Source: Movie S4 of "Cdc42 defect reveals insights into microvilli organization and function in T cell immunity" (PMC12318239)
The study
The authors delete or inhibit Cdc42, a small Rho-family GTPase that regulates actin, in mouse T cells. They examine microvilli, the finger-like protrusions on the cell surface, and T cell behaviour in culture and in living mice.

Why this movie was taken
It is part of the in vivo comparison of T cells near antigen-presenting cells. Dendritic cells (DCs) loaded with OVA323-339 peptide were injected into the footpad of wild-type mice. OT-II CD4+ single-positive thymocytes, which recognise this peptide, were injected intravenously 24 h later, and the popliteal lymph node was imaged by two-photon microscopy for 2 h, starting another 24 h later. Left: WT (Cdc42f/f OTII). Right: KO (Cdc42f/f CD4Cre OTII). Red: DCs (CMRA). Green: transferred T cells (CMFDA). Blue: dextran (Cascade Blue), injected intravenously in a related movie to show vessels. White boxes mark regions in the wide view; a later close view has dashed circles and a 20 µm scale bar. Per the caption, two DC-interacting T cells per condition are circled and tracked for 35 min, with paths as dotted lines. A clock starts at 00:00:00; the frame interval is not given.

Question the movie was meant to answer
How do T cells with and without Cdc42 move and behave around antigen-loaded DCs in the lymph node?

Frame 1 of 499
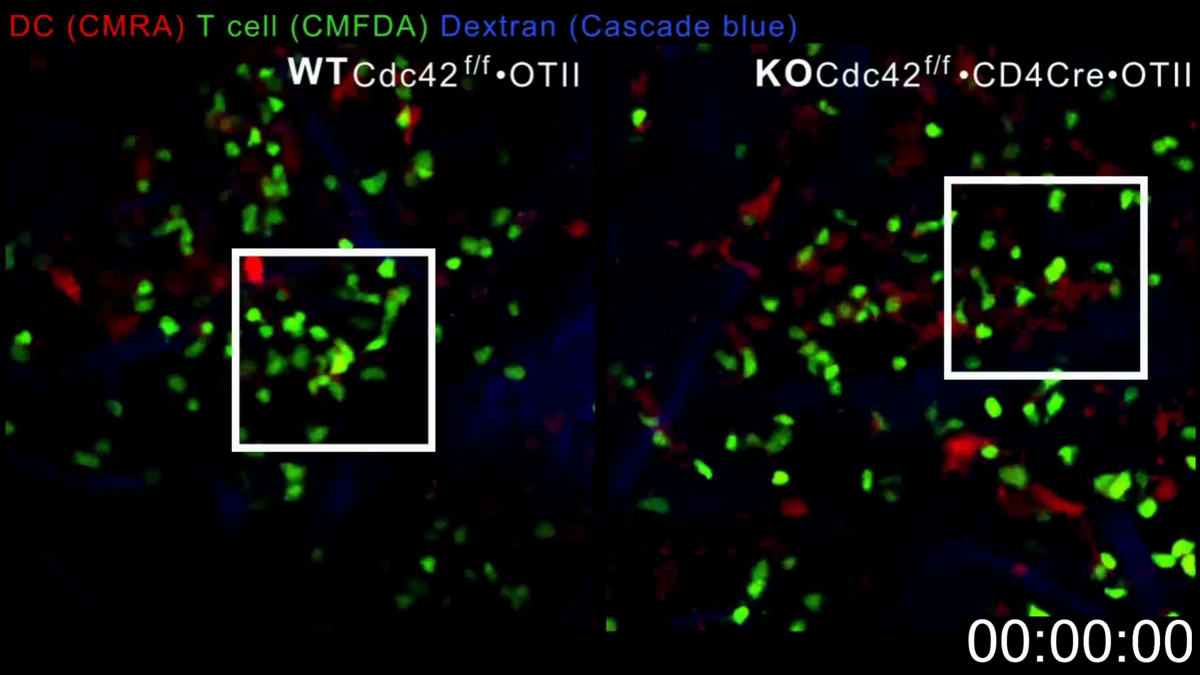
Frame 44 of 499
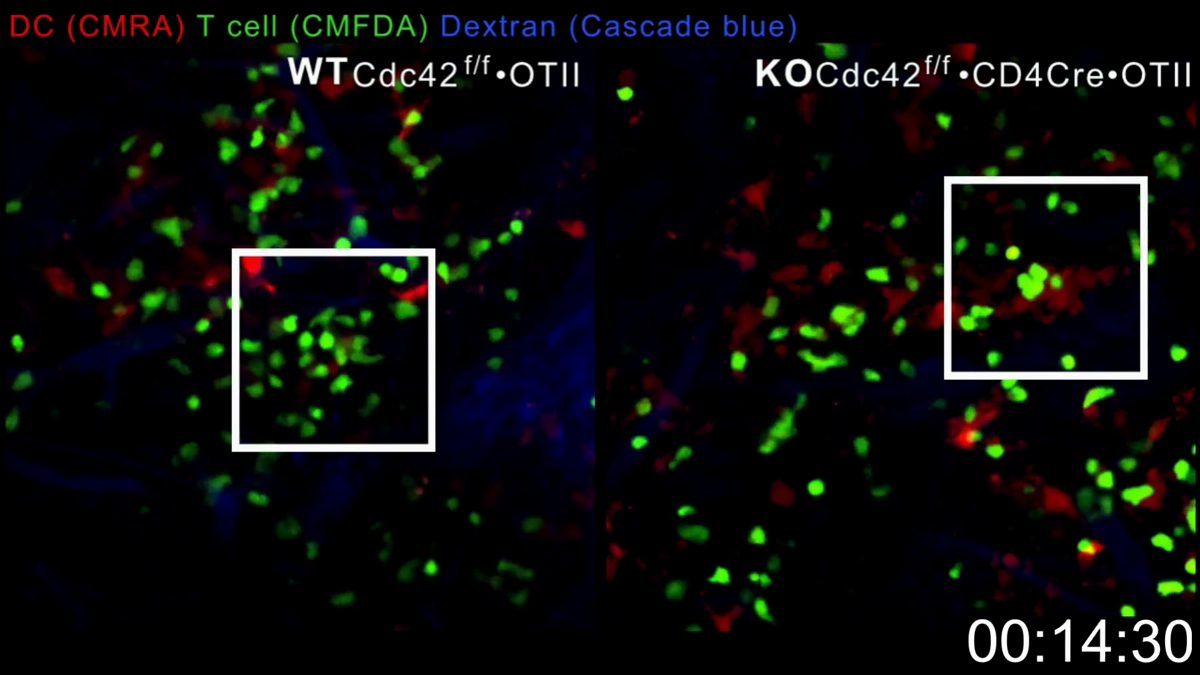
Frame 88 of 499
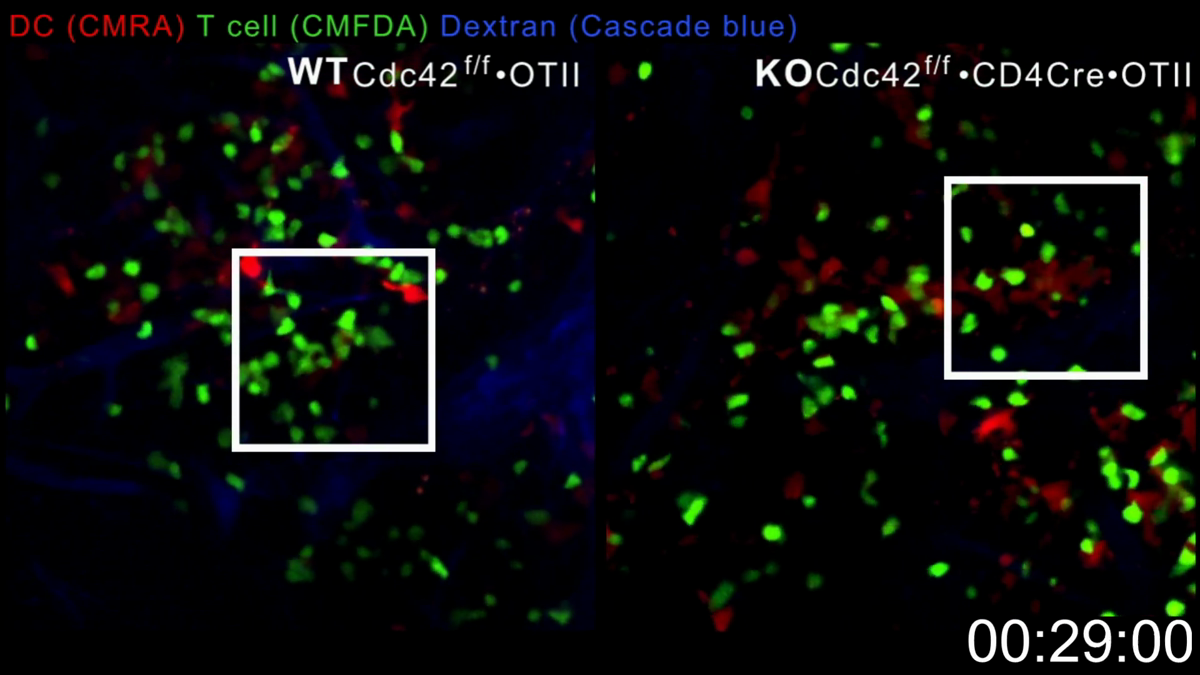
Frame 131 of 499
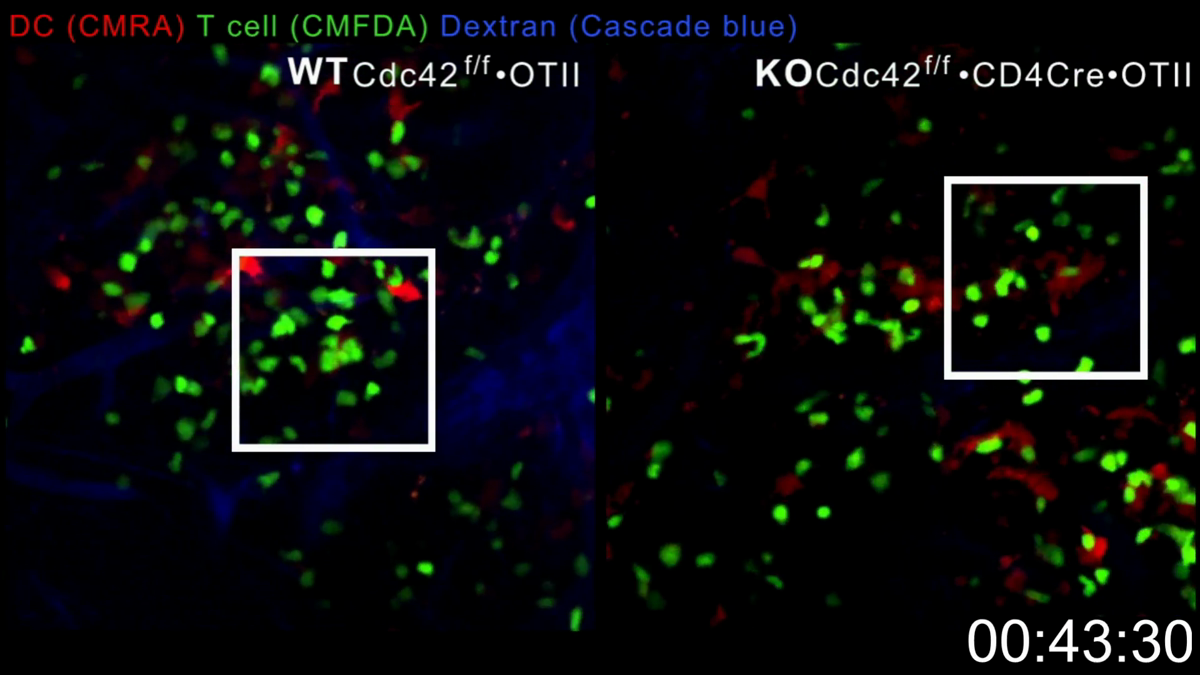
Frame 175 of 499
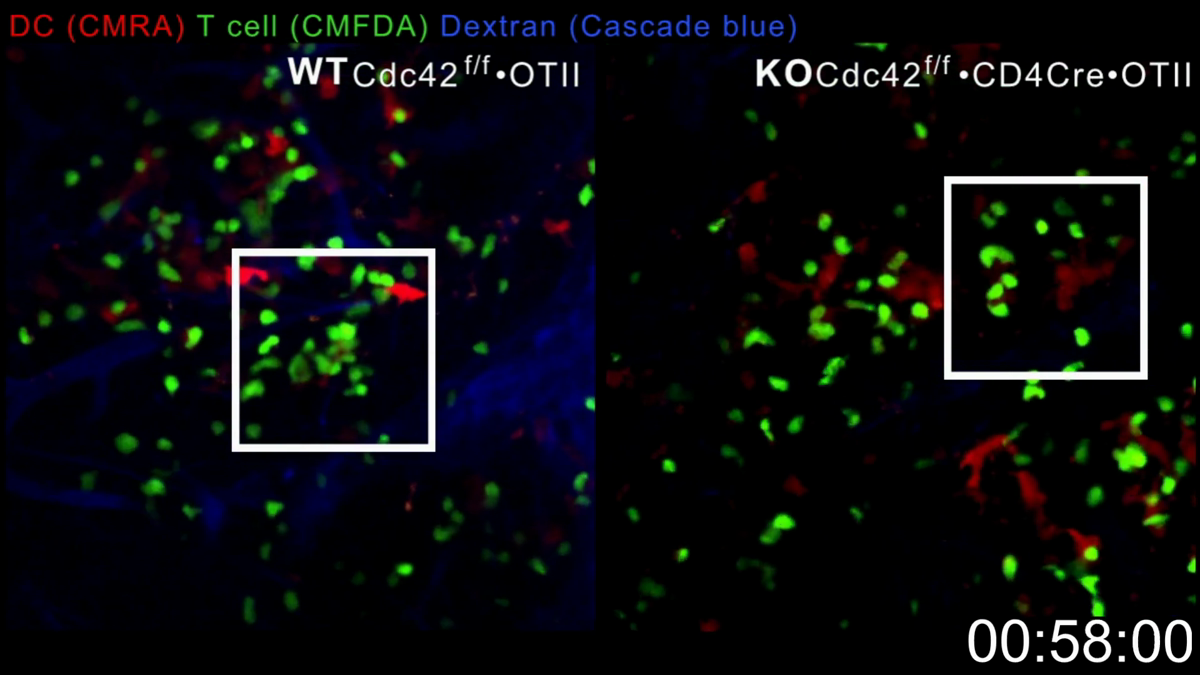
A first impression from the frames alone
Cdc42-deficient T cells move more than WT, near and away from labelled DCs. The earlier summary's measurements give median track speeds of about 1.9 (KO) and 1.2 (WT) µm/min, with fewer nearly still KO cells both near and away from DCs. Known: Cdc42 supports actin polarity, so slower crawling might be expected. Inference: loss could weaken general adhesion or retention, or KO cells may be less fully activated and so less arrested. WT crowding, depth and field choice could also produce it. Speeds are low estimates because fast and crowded cells are lost in the projection.

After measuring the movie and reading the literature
T cells lacking Cdc42 move faster, already reported
In this lymph node movie, T cells missing the actin regulator Cdc42 move about 1.4 times faster than normal T cells and fewer stay still (46 of 310 tracks against 91 of 281), but the source paper already plots this, and the movie holds only one recording of each kind.

T cells without Cdc42 do move more than WT cells in this movie. Tracking 130 time points 30 s apart, with common motion removed, gave median speeds of 1.18 µm/min for WT (281 tracks) and 1.69 for KO (310). Nearly still tracks were 91 of 281 in WT and 46 of 310 in KO. Five other tracker settings agreed. Speeds are low estimates, because fast and crowded cells are lost.

The difference holds at matched density and brightness, near and far from labelled DCs, and in every ten-minute block. Two measures that need no tracking agree. Dropping alternate WT frames raised the measured speed from 1.19 to 2.2, so the method detects a known change. Resampling blocks of the field gave a KO/WT ratio of 1.43 (1.19-1.68).

The cause is untested. The panels come from separate recipients, one field each, and no statistic here covers variation between mice. Block medians overlap, and the fastest WT quadrant outruns two KO quadrants. S3, offered as another site, is another box in the same recording. Where both genotypes share a node, around the HEV in S2, KO cells were not faster in any of six settings. CASIN-treated cells in S5 were slower than untreated ones. Those movies show entry from blood, so they limit the claim without refuting it.

If KO cells merely escape arrest on DCs, the gain should be larger beside DCs. One setting suggested so, but across seven DC definitions the near ratio was 1.25-1.79 and the far ratio 1.34-1.45, and every interval for the difference included no effect. I therefore hold lost arrest only as the best guess. It is supported by very slow WT movement compared with the >10 µm/min cited for free node T cells and by the paper's lower APC engagement. General loss of adhesion and a difference between fields or mice remain open. A faster motor looks unlikely, since on ICAM-1 KO cells adhere and move less.

None of this is new. Fig. 7C and 7D plot higher KO track speed in migratory and engaged cells, the S3 title states it, and the Discussion offers reduced APC dwell time or impaired integrin engagement. Two cautions for readers: cells were sorted into those classes by their own displacement, and S10, called a comparable pattern for CASIN, plots only HEV adhesion and dwell time. The finding is real in these pixels, already reported, and scores low.

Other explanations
1. Field, depth or mouse difference as main cause in this movie (about 30 %). For: separate recipients, one field each; block medians overlap. Against: block-resampled ratio excludes 1 within these two fields; holds in every time block and in the density and brightness classes; the paper sums three experiments.
2. General loss of adhesion or retention, independent of antigen (about 20 %). For: gain far from DCs with no clear near/far difference; non-adherence in S8E; HEV defect. Against: KO not faster in the shared node of S2, though the place differs.
3. Tracking, drift or crowding artefact (<5 %): common motion removed, density matched, two tracker-free measures agree, positive control works.
4. Survivor selection: few KO cells enter, perhaps unusual ones. Not testable here.

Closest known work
PMC12318239 (source; text passages, Fig. 7, S8 and S10 opened): same claim, same recording, same candidate cause. Nothing is left as new in the observation.
PMC6682365 (passages opened): OT-II cells and peptide-loaded DCs in the popliteal node; ICAM-1/2-deficient DCs form fewer stable contacts, but TCR-dependent arrest remains. Same system, defect on the DC side, no Cdc42.
PMC4865483 (abstract only): node T cells average >10 µm/min; a speed reference only.
PMC7028084 (abstract only): partial Arp2/3 loss makes T cells bleb; a different gene.

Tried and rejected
A larger gain near DCs as support for lost arrest: withdrawn after 7 DC definitions; all intervals include 1. S3 as an independent repeat: rejected. S3-S4 pixel correlation peaked at the same frame but only near 0.5, so identity rests on matching cells by eye. First S2/S5 script gave no output; a lighter one was run. S2 'slower': narrowed to 'not faster', since the gap depends on link distance. Drift, crowding or brightness as the cause: not supported.

